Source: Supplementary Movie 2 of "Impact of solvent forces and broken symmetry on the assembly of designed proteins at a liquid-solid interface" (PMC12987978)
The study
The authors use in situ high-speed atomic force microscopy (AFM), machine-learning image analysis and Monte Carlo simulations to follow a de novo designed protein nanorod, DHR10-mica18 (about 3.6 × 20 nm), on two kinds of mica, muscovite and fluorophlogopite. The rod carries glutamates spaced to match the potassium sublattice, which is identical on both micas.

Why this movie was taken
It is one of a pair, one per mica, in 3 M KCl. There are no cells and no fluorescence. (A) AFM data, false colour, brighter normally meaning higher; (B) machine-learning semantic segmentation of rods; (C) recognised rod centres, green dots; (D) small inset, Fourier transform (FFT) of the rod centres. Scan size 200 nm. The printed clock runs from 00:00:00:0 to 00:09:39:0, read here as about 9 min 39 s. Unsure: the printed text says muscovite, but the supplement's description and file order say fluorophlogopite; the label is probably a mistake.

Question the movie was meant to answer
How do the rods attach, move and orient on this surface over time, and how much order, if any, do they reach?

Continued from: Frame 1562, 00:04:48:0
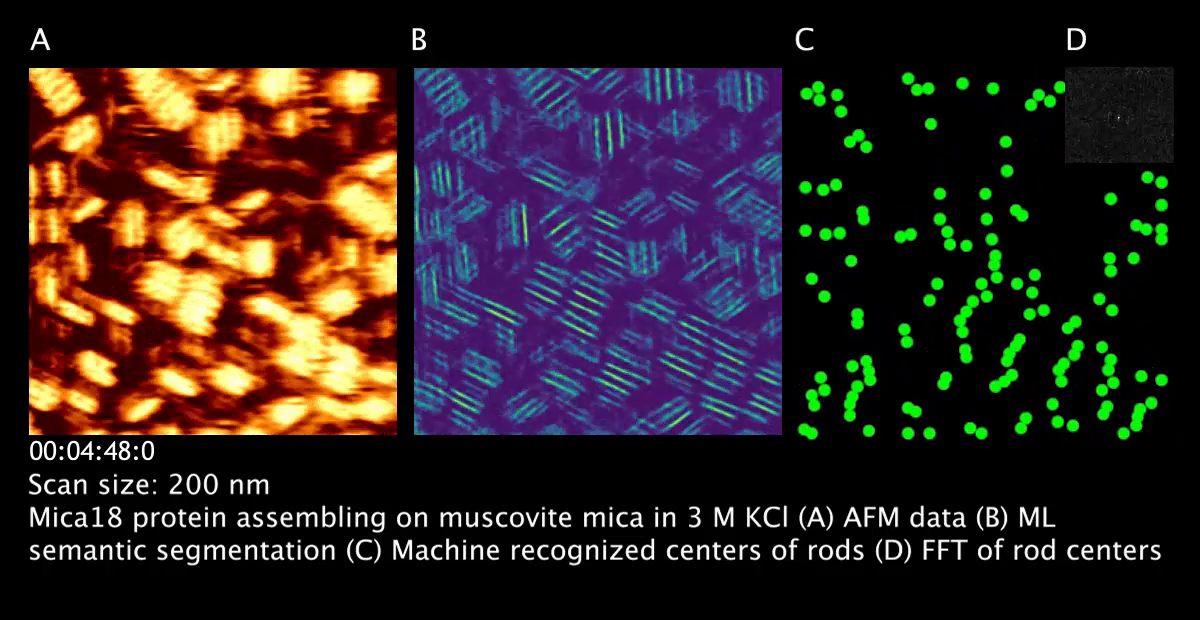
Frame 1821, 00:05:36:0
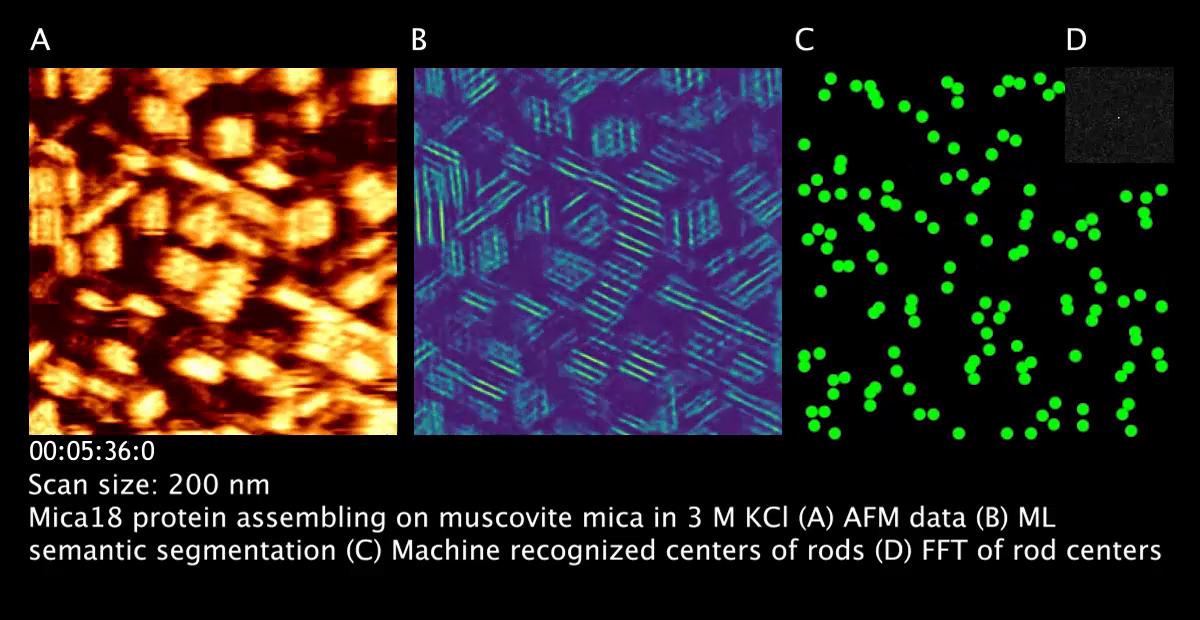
The rods are now extending order mainly along single files, adding neighbours side by side, while competing directions still bound each file. From the central patch, parallel tilted rods build a long ladder by about 5:04; its centres form one nearly continuous file through 5:20, and segmentation still shows much of the ladder at 5:36. Probably each end rod offers a side-on binding site that holds arrivals in the same direction.

Lower right, the parallel patch persists without clearly widening. On the left, near-vertical stacks persist, and around 5:12 a narrow bundle in the third direction settles beside them and stays. It is about two rod lengths long, so rods probably lie end to end there.

At 5:28 the AFM signal streaks and darkens, but the main stacks reappear in place, so this was a scan disturbance rather than desorption. The central file looks broken in the 5:36 centres, probably through missed detections. The FFT keeps only its central spot: long files have not become a shared lattice.

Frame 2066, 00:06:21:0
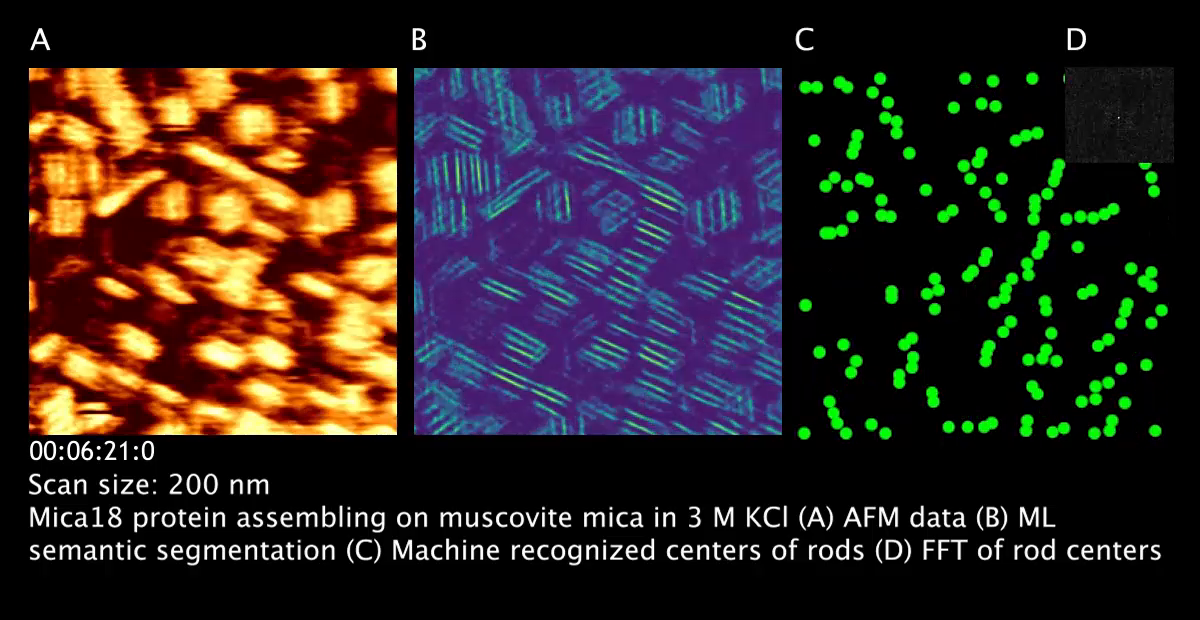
Small bundles are still being lost or replaced while rods already aligned in the shared tilted direction hold, so the layer is sorting itself locally rather than simply filling. Below the long-lived near-vertical stacks on the left, two small bundles of the same orientation last until about 6:06, then are gone by 6:13, leaving a gap that stays open to 6:21. The larger stacks beside them survive, again suggesting that side contacts slow escape.

Toward the lower left, a bundle in a competing direction disappears around 6:06, and tilted bundles merge into a strip more than two rod lengths long. Probably its rods were released and others bound, or they turned, but the scans are too slow to tell.

The central ladder becomes readable again, with a nearly continuous file of centres about 80 nm long, supporting missed detections rather than a real break at 5:36. The narrow bundle in the third direction also persists, and the FFT shows only its central spot: competing directions still prevent a shared lattice.

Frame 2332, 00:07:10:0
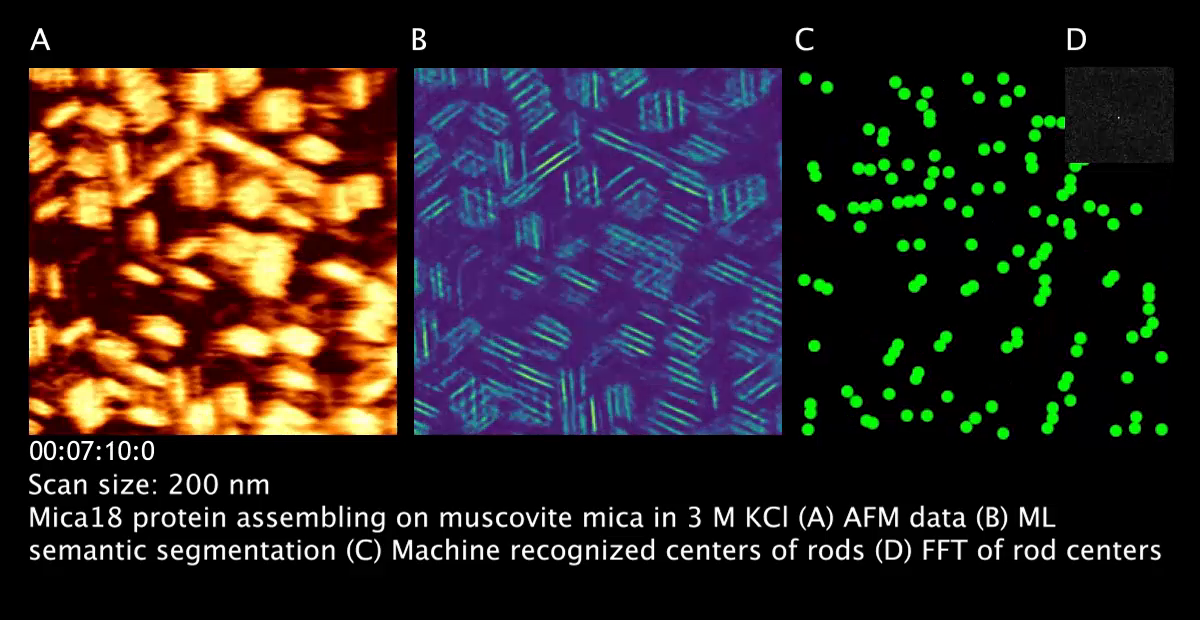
The rods are still exchanging locally: competing directions regain ground while the larger aligned stacks hold, so order is not advancing steadily. The gap below the left near-vertical stacks refills by 6:30 with a small bundle of three or four rods in the same direction. A second bundle joins it end to end at 6:46 and is gone by 6:58, while the first stays. Such reversals fit short contacts that add little grip, and neighbouring stacks probably leave this direction favoured there.

Near the lower edge, a near-vertical bundle binds at about 6:34 just above others of its direction that stood at the edge before and are now carried into view as the scanned area drifts. By 7:10 the group is prominent beside the tilted strip that had merged there, so only part of it is newly bound. The narrow third-direction bundle weakens, then by 7:10 lengthens until it meets a tilted strip in a chevron, a boundary neither can easily cross.

The central ladder is clearest around 6:38–7:02, then its upper-left part turns cross-hatched and its file of centres breaks. Rods may be reorienting, but one blurred scan cannot establish that. Parallel files lower right also shorten after 7:02, and the FFT still shows only its central spot.

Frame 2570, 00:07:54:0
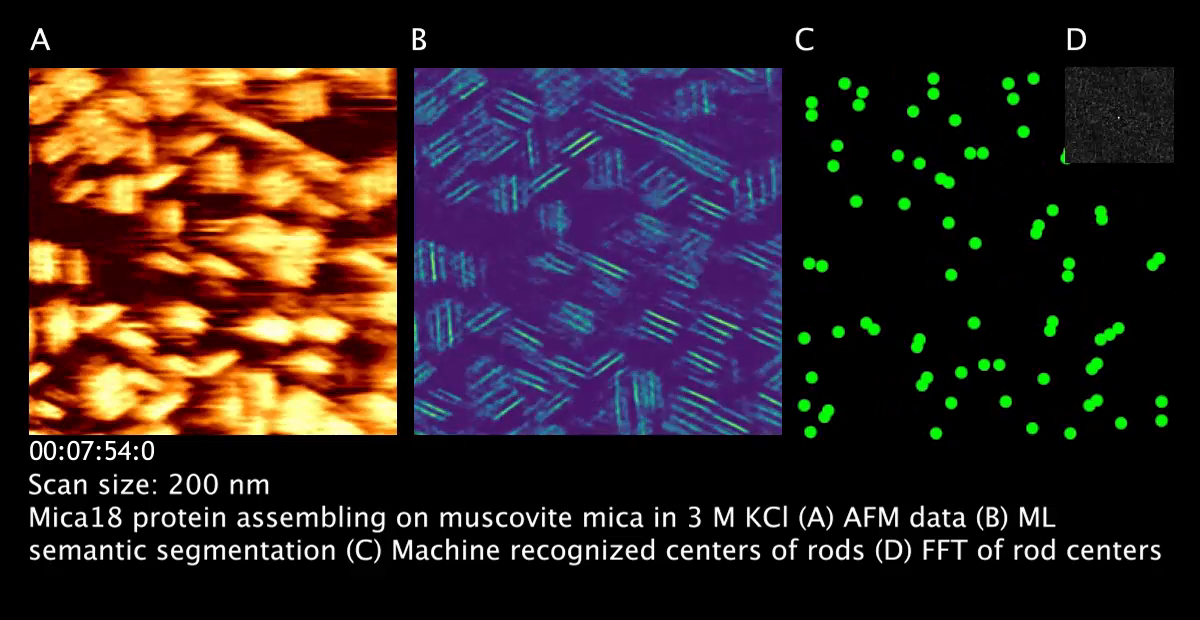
The layer is still exchanging small bundles while its larger stacks hold, and alignment peaks without spreading. Around 7:26 the central ladder and the parallel files at lower right are sharply resolved, with the central file of centres nearly continuous. That corrects my 7:10 suggestion that the ladder's rods might be reorienting: mostly they were poorly resolved.

Weakly supported rods keep leaving. A small near-vertical bundle occupies the gap on the left at 7:18 and is gone by 7:26; the gap then stays largely empty, perhaps because visiting rods find few side contacts. The long third-direction bundle splits by 7:18 into two short, staggered pieces, while the tilted strip it met persists, so the chevron was not a fixed boundary. Its end-to-end joints probably grip less than side-by-side contacts.

By 7:54 recognised centres fall by roughly half, but the main islands remain amid growing scan-line streaks, so this is mostly lost detection rather than desorption. The grainier FFT fits having fewer centres, not new order.

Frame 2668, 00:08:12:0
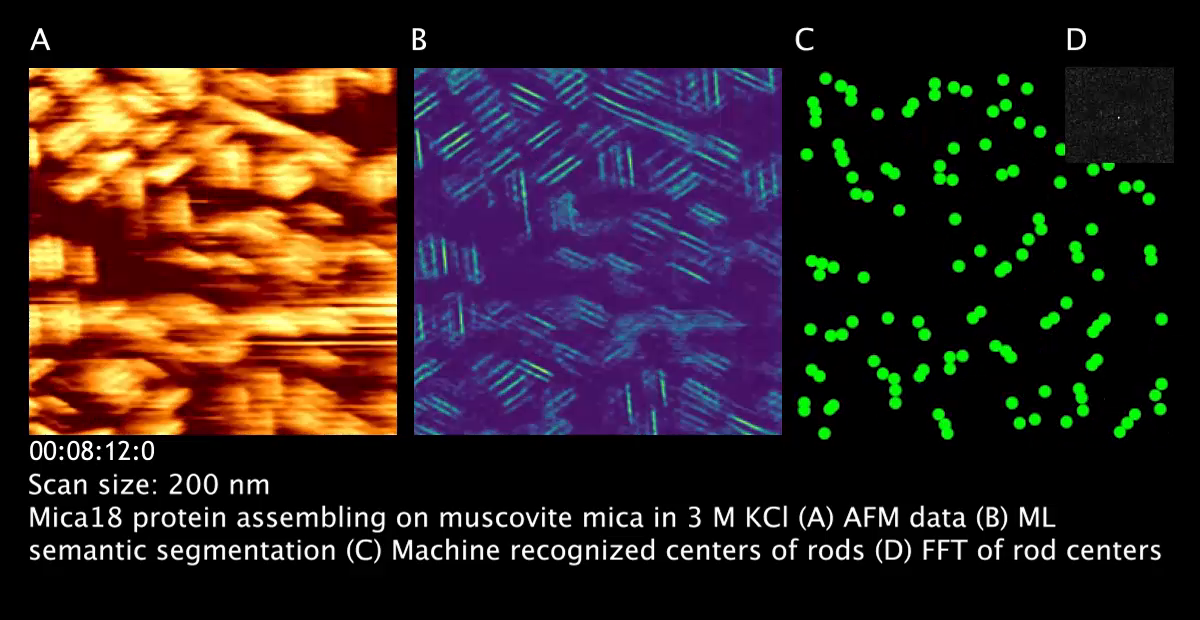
The rods are still swapping directions at the margins, and now a long file comes apart as well. The long ladder of tilted rods, carried right of centre by slow scan drift, is still continuous at about 7:59. By 8:01–8:03 its middle has separated into small bundles, leaving a shorter ladder of parallel tilted rods that stays legible to 8:10, while lower-right files hold. Rods in its middle probably left, slid or turned, which shows that a long file is only as secure as its weakest link.

Above the large left gap, a near-vertical bundle gives way to tilted rods by 8:01–8:03. A narrow near-vertical pair appears beside them at 8:12. Lower down, near the left edge, a tilted bundle becomes near-vertical by 8:03 and remains so through 8:10, next to stacks of that direction. These rods may rotate or be replaced; neighbours probably bias which direction lasts.

The upper strip, about three rod lengths long, persists throughout. This qualifies my view that end-to-end arrangements are weak: side contacts across its few-rod width probably stabilise it. Recognised centres rebound by 7:58, confirming missed detections. At 8:12, the apparent fusion of lower islands is scan-line smearing, and the FFT still shows no lattice.

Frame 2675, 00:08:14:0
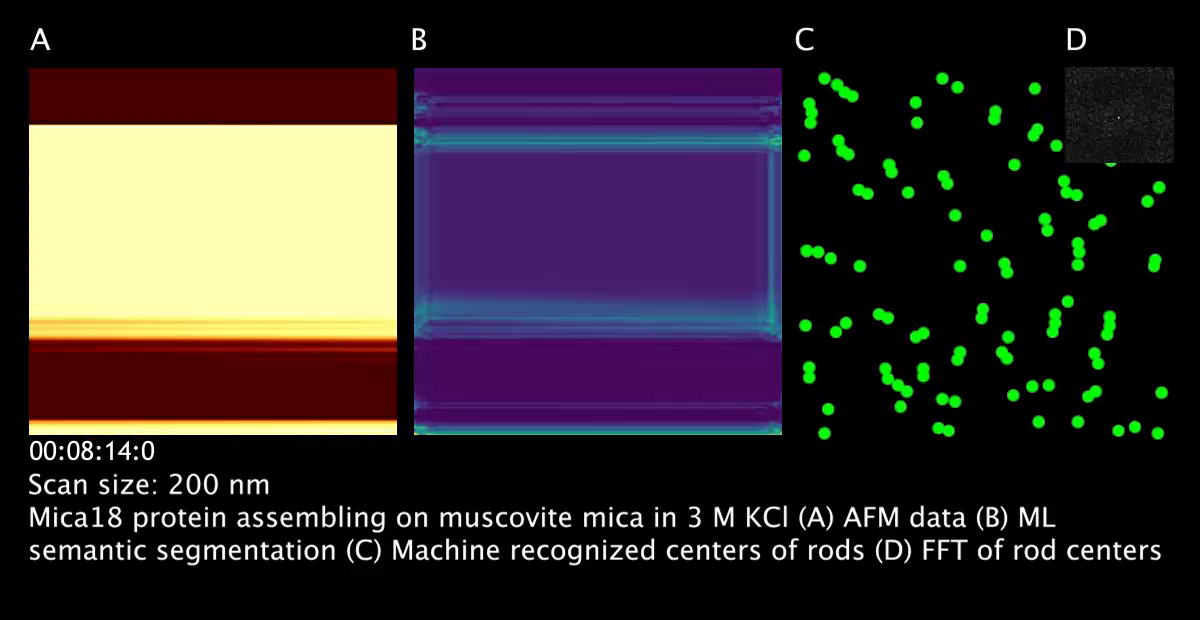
The rods cannot be followed at 8:14, because the AFM loses the surface again. The flat bands spanning the full scan width are neither a solid protein layer nor sudden desorption, and segmentation marks only their borders.

One second earlier the layer was intact. The lower islands stood apart again, confirming that their apparent fusion at 8:12 was smearing. The long upper strip, the near-vertical stacks at the left edge and the open gap beside them all held, so these neighbour-supported rods kept their places until just before the break.

The recognised centres thin sharply at 8:13, mainly in the middle and lower parts, then recover on the blank scan. This is not rods leaving and rebinding: the sparse set suits the smeared 8:12 scan, and the fuller set probably belongs to 8:13, strengthening the case for a one-scan lag. Its short files still point in several directions, and the FFT shows no lattice peaks. Whether the stacks survive the break must await the next readable scan.

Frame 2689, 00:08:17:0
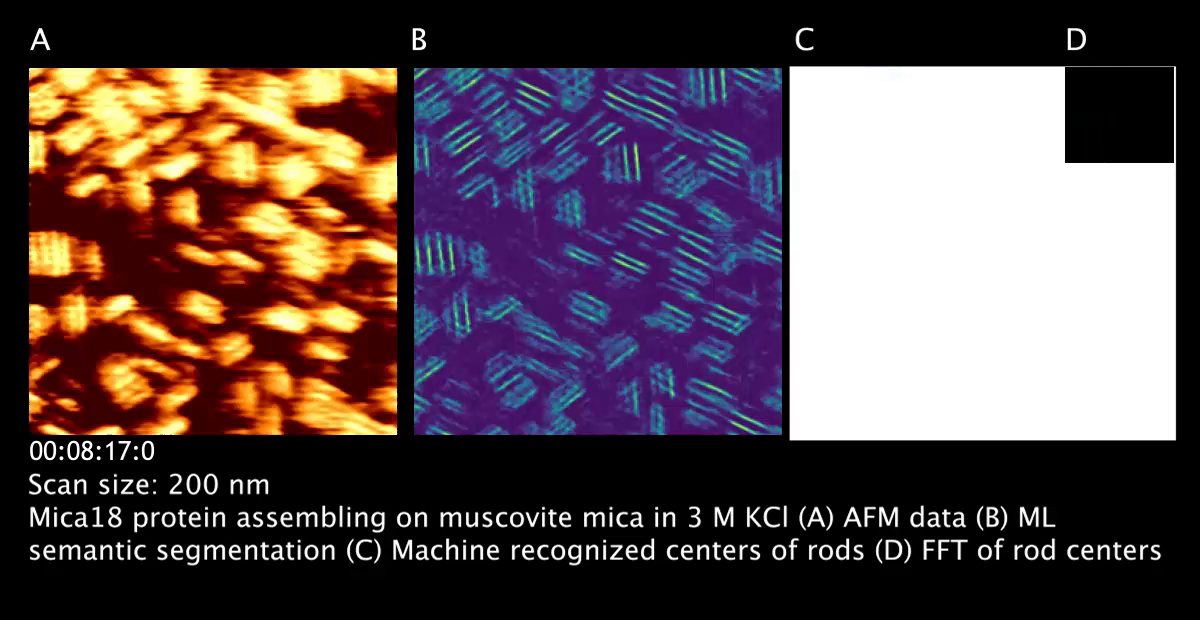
The rod layer survives the second break too. When the AFM regains the surface at 8:17, dozens of stacks again lie in about three directions, so the flat bands were a lost signal and the rods had neither desorbed nor fused. The near-vertical stack at the left edge still shows several parallel rods beside the open gap, and a long tilted strip remains toward the upper right. Right of centre, parallel tilted rods still form a ladder, consistent with side contacts holding rods through the gap. A rounded island at lower left shows mixed directions, but scan-line smearing leaves it unclear whether its rods are turning.

The empty centre map and FFT do not mean an empty surface, because rods are visible in the height map and segmentation. They probably record no detections on the preceding blank scan. Likewise, the four edge centres and striped FFT at 8:16 fit false detections on blank-band borders, as at 3:35. This again supports the one-scan lag, so order cannot be judged from the FFT here.

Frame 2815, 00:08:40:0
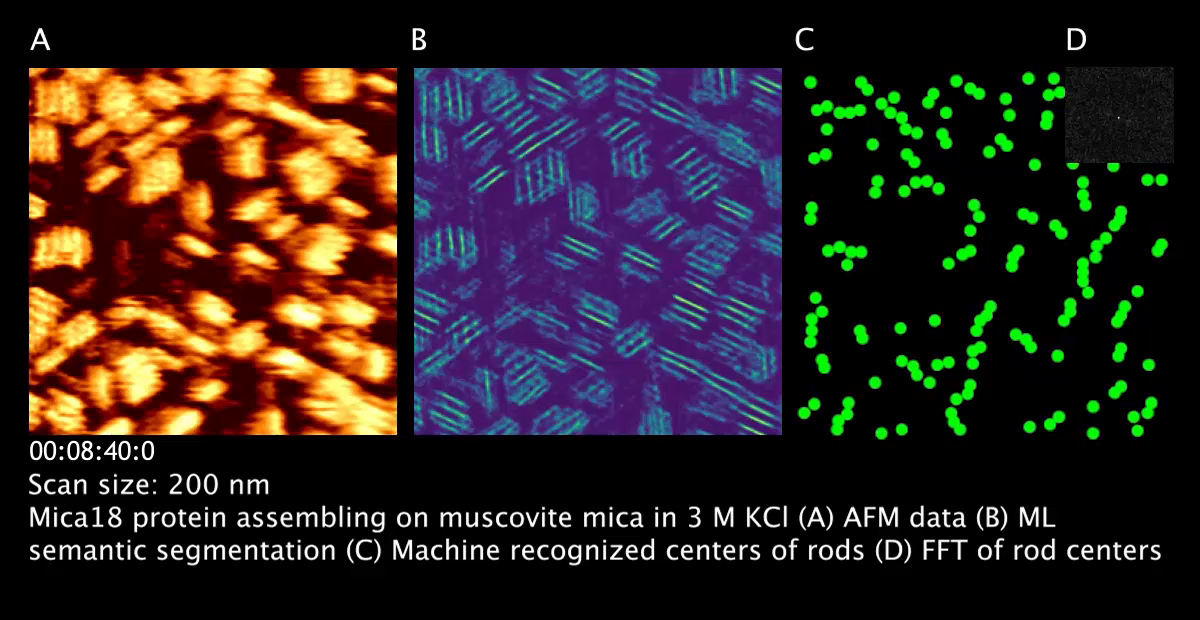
The rods are still switching between lattice directions at the small-stack scale, with no net ordering. Below the long-lived near-vertical stack at the left edge, two near-vertical bundles stand clear at 8:24, but tilted rods occupy that place by 8:32 and remain at 8:40. The stack just above kept its direction, which weakens my idea that neighbours bias which direction lasts. Conversely, above the gap a near-vertical ladder of about four or five rods becomes clear by 8:24 and persists, so side-by-side packing probably stabilises whichever direction gains enough rods.

The gap stays open, holding only a faint, low patch: perhaps rods visiting too briefly to resolve, or tip noise. Aligned files on the right largely hold, and a tilted strip more than three rod lengths long is clear at lower right by 8:40.

Vertical stripes at 8:28 are scan interference, and the drop in centres at 8:37 reverses by 8:40, so neither signals desorption. The restored FFT shows only its central spot.

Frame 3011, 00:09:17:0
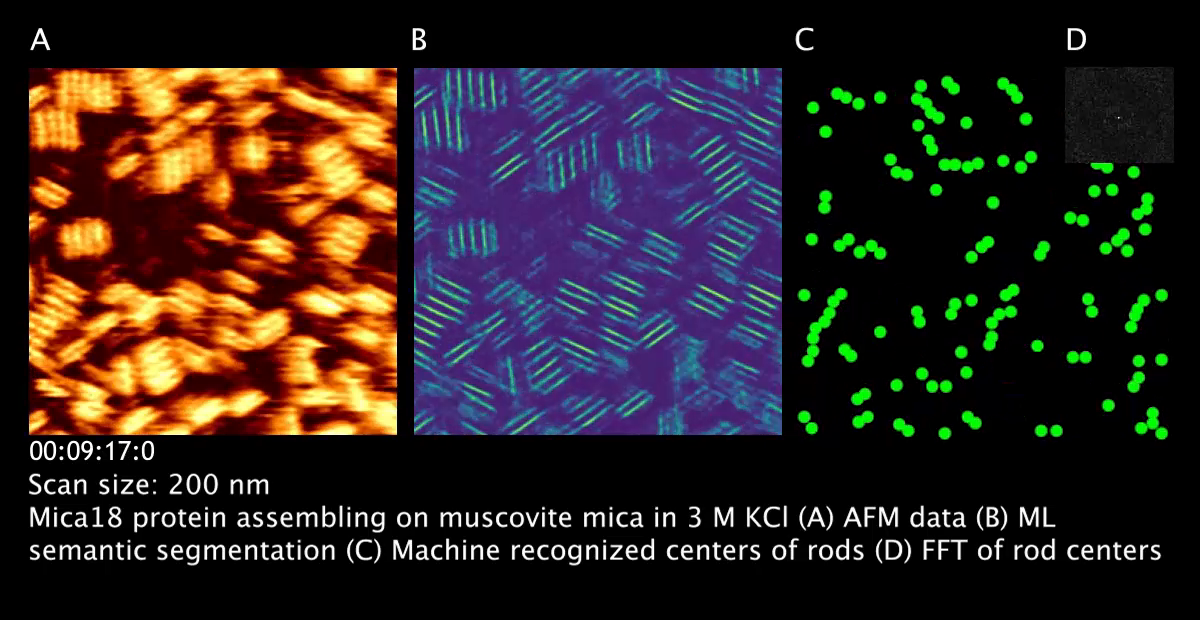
Broad stacks still hold and grow by adding rods at their sides, while less secure arrangements break up. Above the open gap, a near-vertical stack widens. By 9:04 a dimmer, probably only partly occupied extension links it to the next near-vertical bundle, and by 9:17 much of that bridge is gone while the stack itself stays broader. Rods at its flank probably come and go until enough neighbours hold them. The near-vertical ladder at the left side of the gap persists with its direction unchanged.

Toward the lower right, the long tilted strip breaks up by 8:52, and a near-vertical island stands there by 9:17 next to newly bare surface, so length alone does not protect a stack. Whole islands shift together by roughly 13 nm, which is scan drift rather than sliding. It carries the left-edge ladder inward, and below it a different stack comes into view, readable from 9:10 as a ladder of about seven tilted rods. This is a newly revealed neighbour in another direction and gives no evidence that the near-vertical rods turned.

Recognised centres end fewer, without matching loss of islands, and the FFT shows no lattice.

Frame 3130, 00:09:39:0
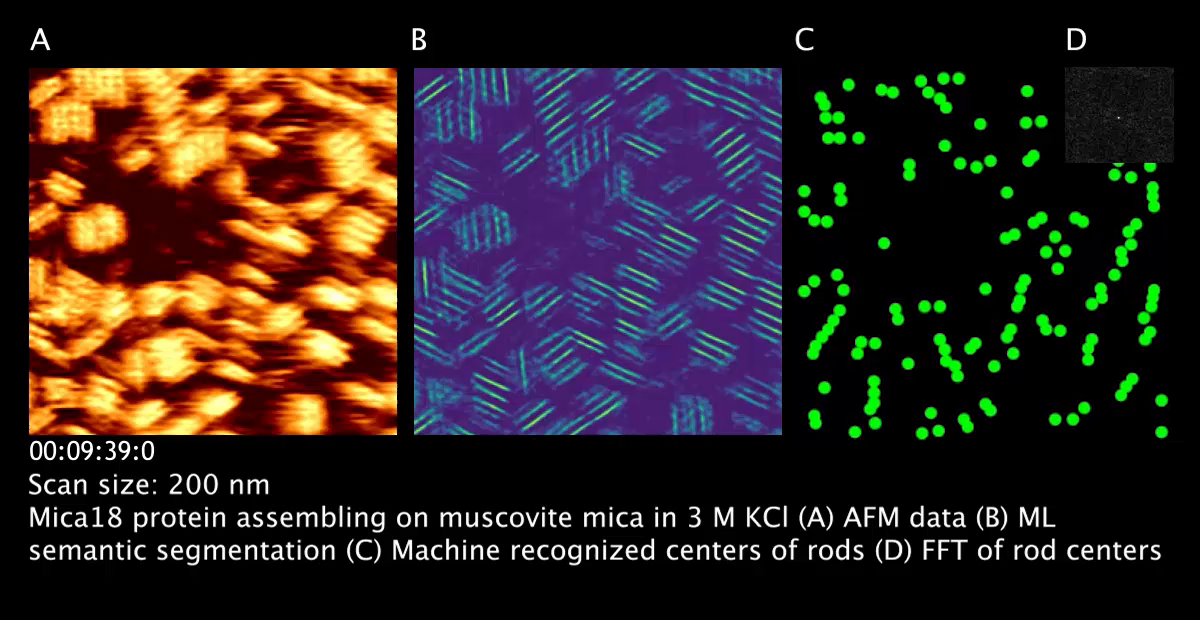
The rods end the movie still exchanging at the margins of lasting stacks, with order confined to local files. To the right of the broad near-vertical stack above the gap, a narrow near-vertical bundle thins by 9:28 and is replaced by tilted rods by 9:31. Toward the lower right, a near-vertical island is replaced within a few seconds by a tilted bundle that stays. This looks like relaxation toward a prevailing direction. The bundle of near-vertical rods at the lower edge is not a new arrival but a persistent group carried further into view by scan drift. It shows that other directions survive: the prevailing tilt holds only about half of the readable rod signal.

The near-vertical ladder beside the open gap persists, and on the right several tilted stacks form parallel files. Beside the gap, two tilted bundles read as one longer strip at 9:39, seen in only one scan. The FFT still shows only its central spot. Over nine minutes, side contacts probably stabilised stacks, while coexisting lattice directions and continual turnover kept them from joining into one shared lattice.

